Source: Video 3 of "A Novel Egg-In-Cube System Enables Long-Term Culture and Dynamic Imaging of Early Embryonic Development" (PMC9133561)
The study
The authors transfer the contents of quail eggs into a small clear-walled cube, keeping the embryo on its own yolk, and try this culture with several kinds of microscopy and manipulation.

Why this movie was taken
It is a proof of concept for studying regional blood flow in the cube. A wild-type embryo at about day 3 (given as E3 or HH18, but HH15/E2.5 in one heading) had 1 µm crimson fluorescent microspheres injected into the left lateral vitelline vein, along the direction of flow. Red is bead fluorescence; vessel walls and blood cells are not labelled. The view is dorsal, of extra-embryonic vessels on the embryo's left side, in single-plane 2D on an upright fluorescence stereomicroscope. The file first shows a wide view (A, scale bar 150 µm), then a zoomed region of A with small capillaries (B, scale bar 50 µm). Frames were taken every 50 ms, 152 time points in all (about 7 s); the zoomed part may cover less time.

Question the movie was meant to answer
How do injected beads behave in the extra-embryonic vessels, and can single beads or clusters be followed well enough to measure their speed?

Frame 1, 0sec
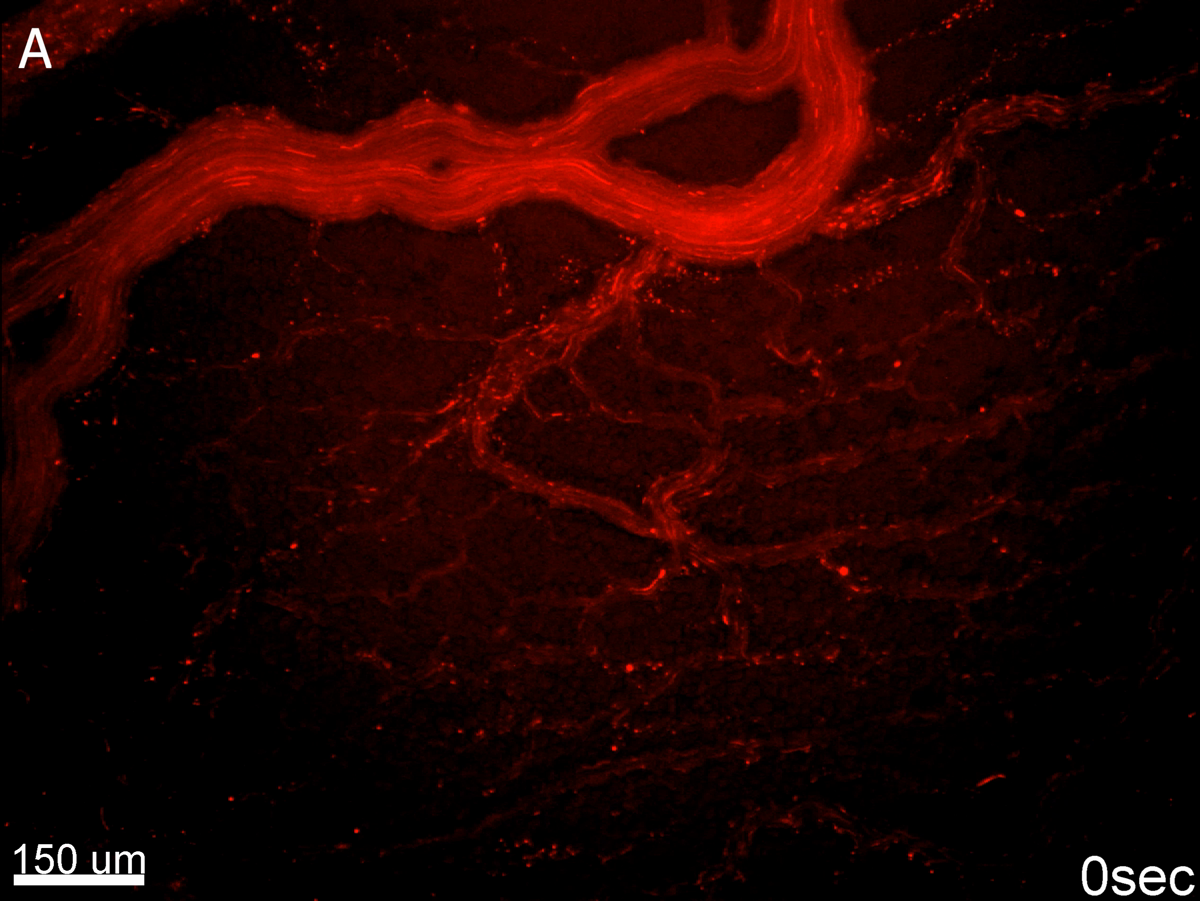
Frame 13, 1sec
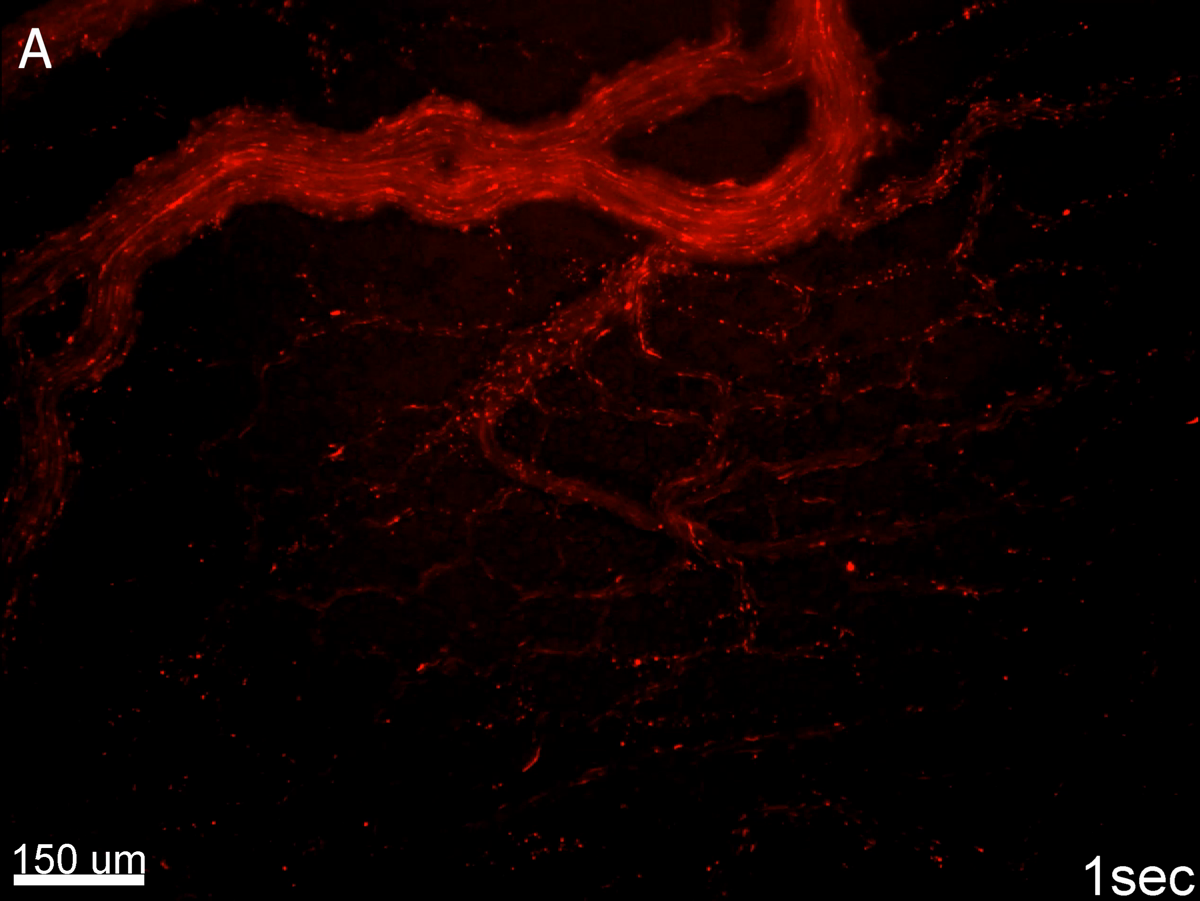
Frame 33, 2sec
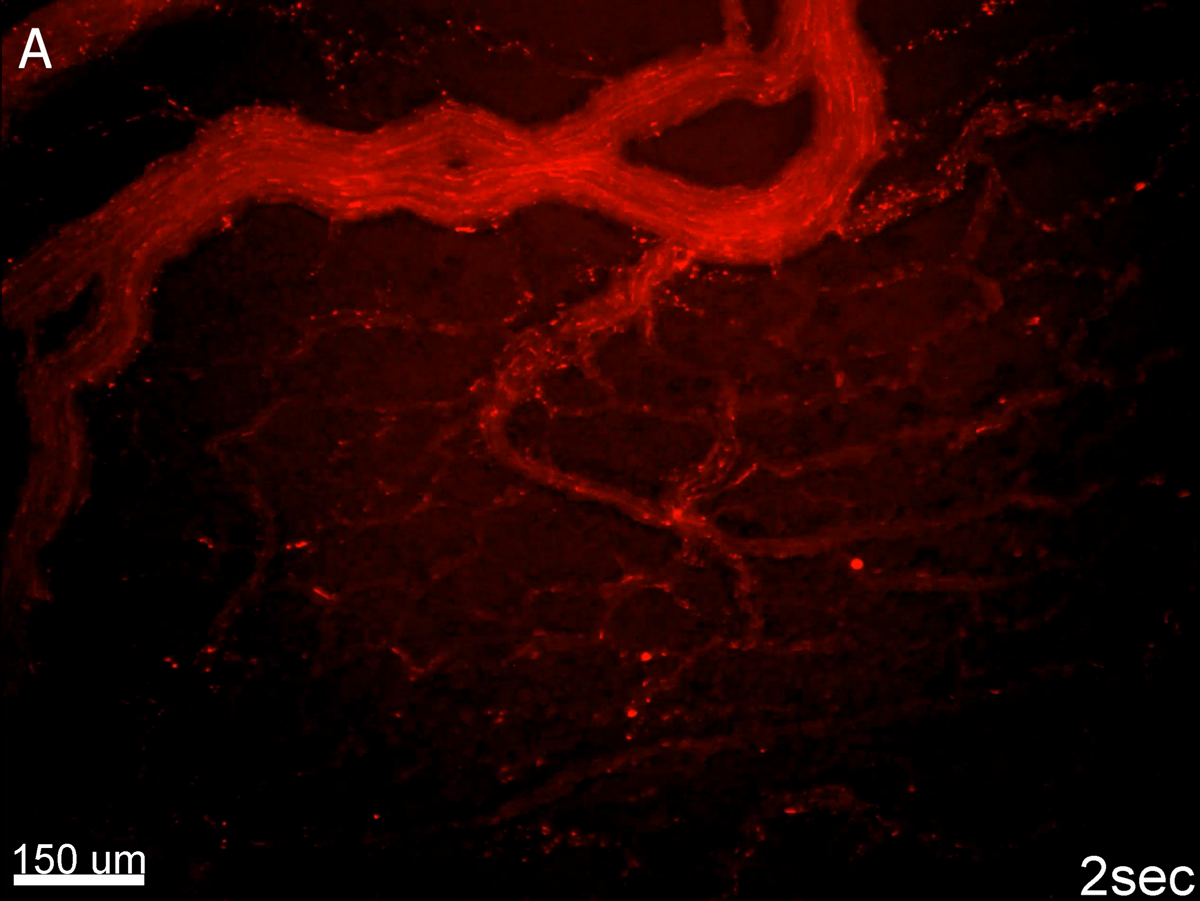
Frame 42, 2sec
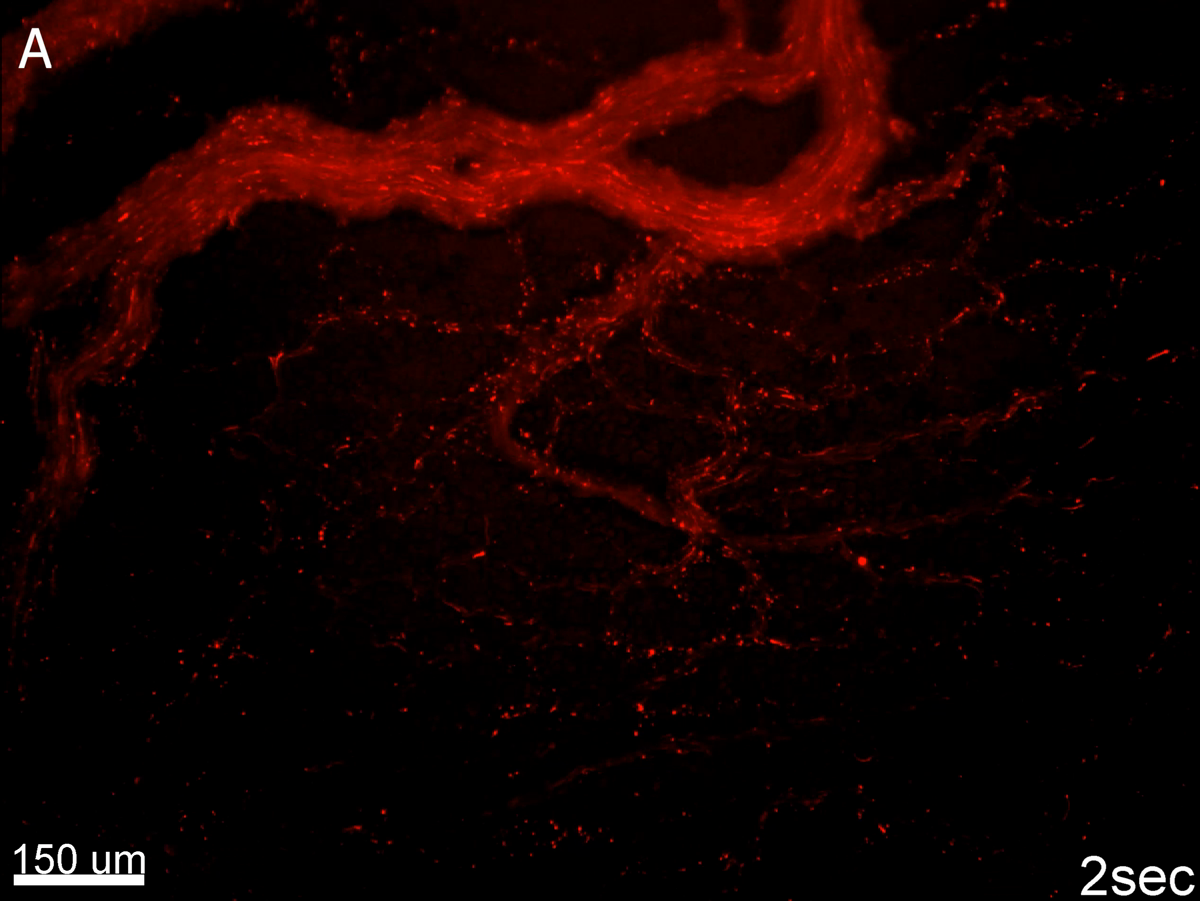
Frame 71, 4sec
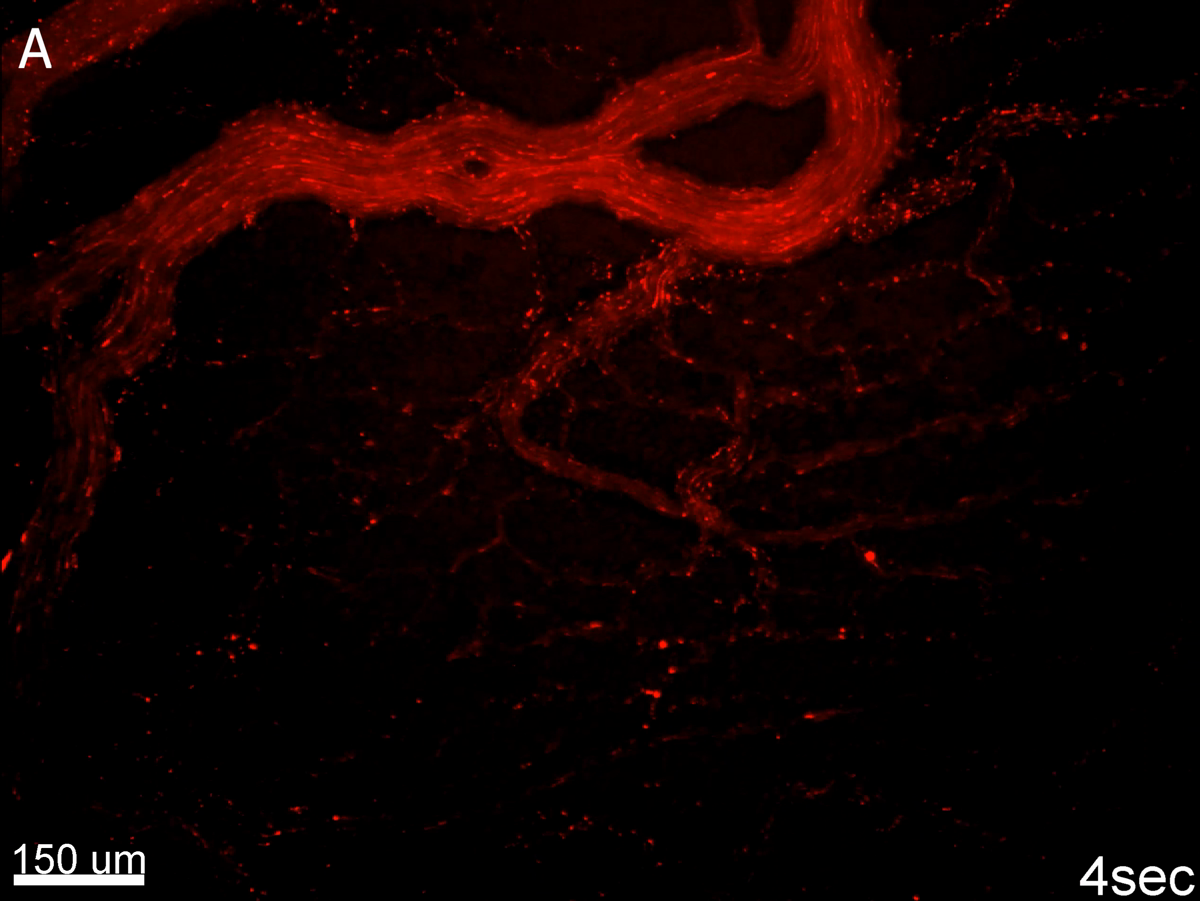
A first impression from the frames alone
Small bead-free, pillar-like obstacle that persists in fast trunk flow but changes apparent outline. Frames: a dark spot, about 20 µm by the earlier estimate, stays bead-free in most sampled frames while streaks bend around it. It drifts with the vessel. It looks round in frames 71, 93, 129 and 149, like a narrow slit or lens in frames 87 and 100, and nearly veiled in frames 33 and 137. Established: intussusceptive remodelling makes transluminal pillars, and remnants left after plexus channels fuse look alike. Inference: it is probably tissue. The changing outline could be out-of-focus beads, or a fold or pillar that only partly spans the lumen so that beads pass above or below it.

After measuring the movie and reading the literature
Small fixed obstacle in a yolk-sac vessel
In one day-3 quail yolk-sac vessel, flowing beads part around a dark spot of about 20 micrometres that moves with the vessel wall, so a fixed obstacle stands there; it is probably a small post or leftover island of tissue, but neither its tissue nature nor its depth could be tested.

Two things the claim needs could not be tested: vessel walls and cells are unlabelled, and there is one focal plane for about 7 s. What follows concerns one spot in one vessel of one embryo.

As the yolk-sac circulation matures, a capillary mesh is remodelled into larger vessels, and tissue caught between merging channels can persist as islands or pillars. With beads as the only label, such a structure would appear as a place that beads do not fill.

That is what is seen. A spot about 24 x 17 µm sits in the trunk upstream of the large island. Its centre keeps a median 19% of the surrounding signal, against 69-89% at six other trunk sites, and stays below half in 147 of 149 frames. It drifts 48.0 px per 100 frames; the adjacent walls drift 46-49. Bead streaks diverge before it and converge after it in 14 of 14 time blocks, and in 0 of 126 blocks at nine control sites, three of them in the same bulge. A shadow, dust or free clump would not do all this. A fixed obstacle is therefore well shown.

Its outline flickers, but mostly without biological meaning. Area varies 39% between single frames without memory; fixed artificial holes vary 23-47%, and both settle to about 10% in 15-frame medians. In frame 87 a bright streak grazes it; in frame 100 a slow bead lies inside it. Frame 137 is veiled, but frame 33 is not at its darkest point. One result goes the other way: aspect varies at the upper end of the artificial range (0.11; range 0.04-0.12), and leaving out lingering-bead frames does not change this. A modest real change of shape is not excluded.

Depth is open. In the clearest frames the spot nears the large island's darkness, which favours a post crossing most of the lumen, but beads lingered inside or at the edge of the outline for up to 1.7 s. Such slow points also occur elsewhere.

I put anchored tissue at about 75%, more likely a remnant than a new pillar. A partial fold or an attached clot remains possible.

Figure 3A shows the spot unmarked; the text passages read do not mention it. Tracer-free pillars are published in chick CAM (PMC2911408), and pillar removal during merging is described there too (PMC8669669). What is left as new is one example in quail yolk sac at day 3. The paper's other movies show no bead flow by their captions; the one opened cannot resolve it.

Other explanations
1. Fold or post spanning only part of the lumen (about 15%). For: occasional veiling (7 of 149 frames at 0.4 or more) and beads inside the outline. Against: residual at or below 0.1 in the clearest tenth of frames. Not excluded by 2D widefield.
2. Wall-attached clot, cell clump or injection debris (about 8%). For: unlabelled and could be anchored; beads were injected into the vitelline vein. Against: smooth streamlines and the symmetric bulge, both indirect. Not excluded.
3. Opaque matter above the vessel casting a shadow (about 2%). Against: streaks split at the spot in 14 of 14 blocks and not at three other sites in the same bulge.
4. Free body, dust, chance bead gap or codec artefact (under 1%). Against: moves with the walls, visible throughout, absent at control sites.
5. For the outline, real deformation. Against: area variation matches fixed synthetic holes; no periodicity. For: aspect SD 0.11 is at the upper end of the synthetic range 0.04-0.12, and 0.14 against 0.03-0.06 in 30-frame medians, n=4 blocks. Small change cannot be told from bead noise.

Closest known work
Nearest, PMC2911408 (passages read): chick CAM pillars defined as intravascular areas with no plasma marker or particle tracer throughout a time series, aligned with the dominant vessel. Same: tracer-free spot in flow, long axis along the vessel. Differs: CAM at days 13-16, mostly at bifurcations, plasma marker also used. Left as new: only one example in quail yolk sac at day 3.
PMC8669669 (passages read): coalescent angiogenesis in chick CAM, with pillars eliminated as capillaries merge. Fits a remnant; differs in tissue and in following it for 33 h.
PMC7478591 (passages read): quail remodelling with injected microspheres and avascular regions in the model; no pillar within a trunk in the passages read.
PMC4019654 (passages read): chick yolk-sac micro-PIV at HH13-17; none in the passages read.
PMC10706262 (passages read): zebrafish pillars average 1.7 µm; over 4 µm is called a mesh, so this spot would be mesh-sized.

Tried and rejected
Whole-mask registration made the spot slide; local walls removed this. Streak length did not explain veil, area or aspect; brightness correlated weakly with veil (0.26). A loose bead tracker gave many chance tracks. Bead dwelling as special to the spot: not supported, 51 bead-frames against a control 95th percentile of 128. Removing lingering-bead frames did not lower aspect variation (0.11 both ways), so those beads do not explain it. A scan for other dark spots gave candidates that by position I read as island margins or wall notches. A patch-registration step failed with a code error and was not rerun.

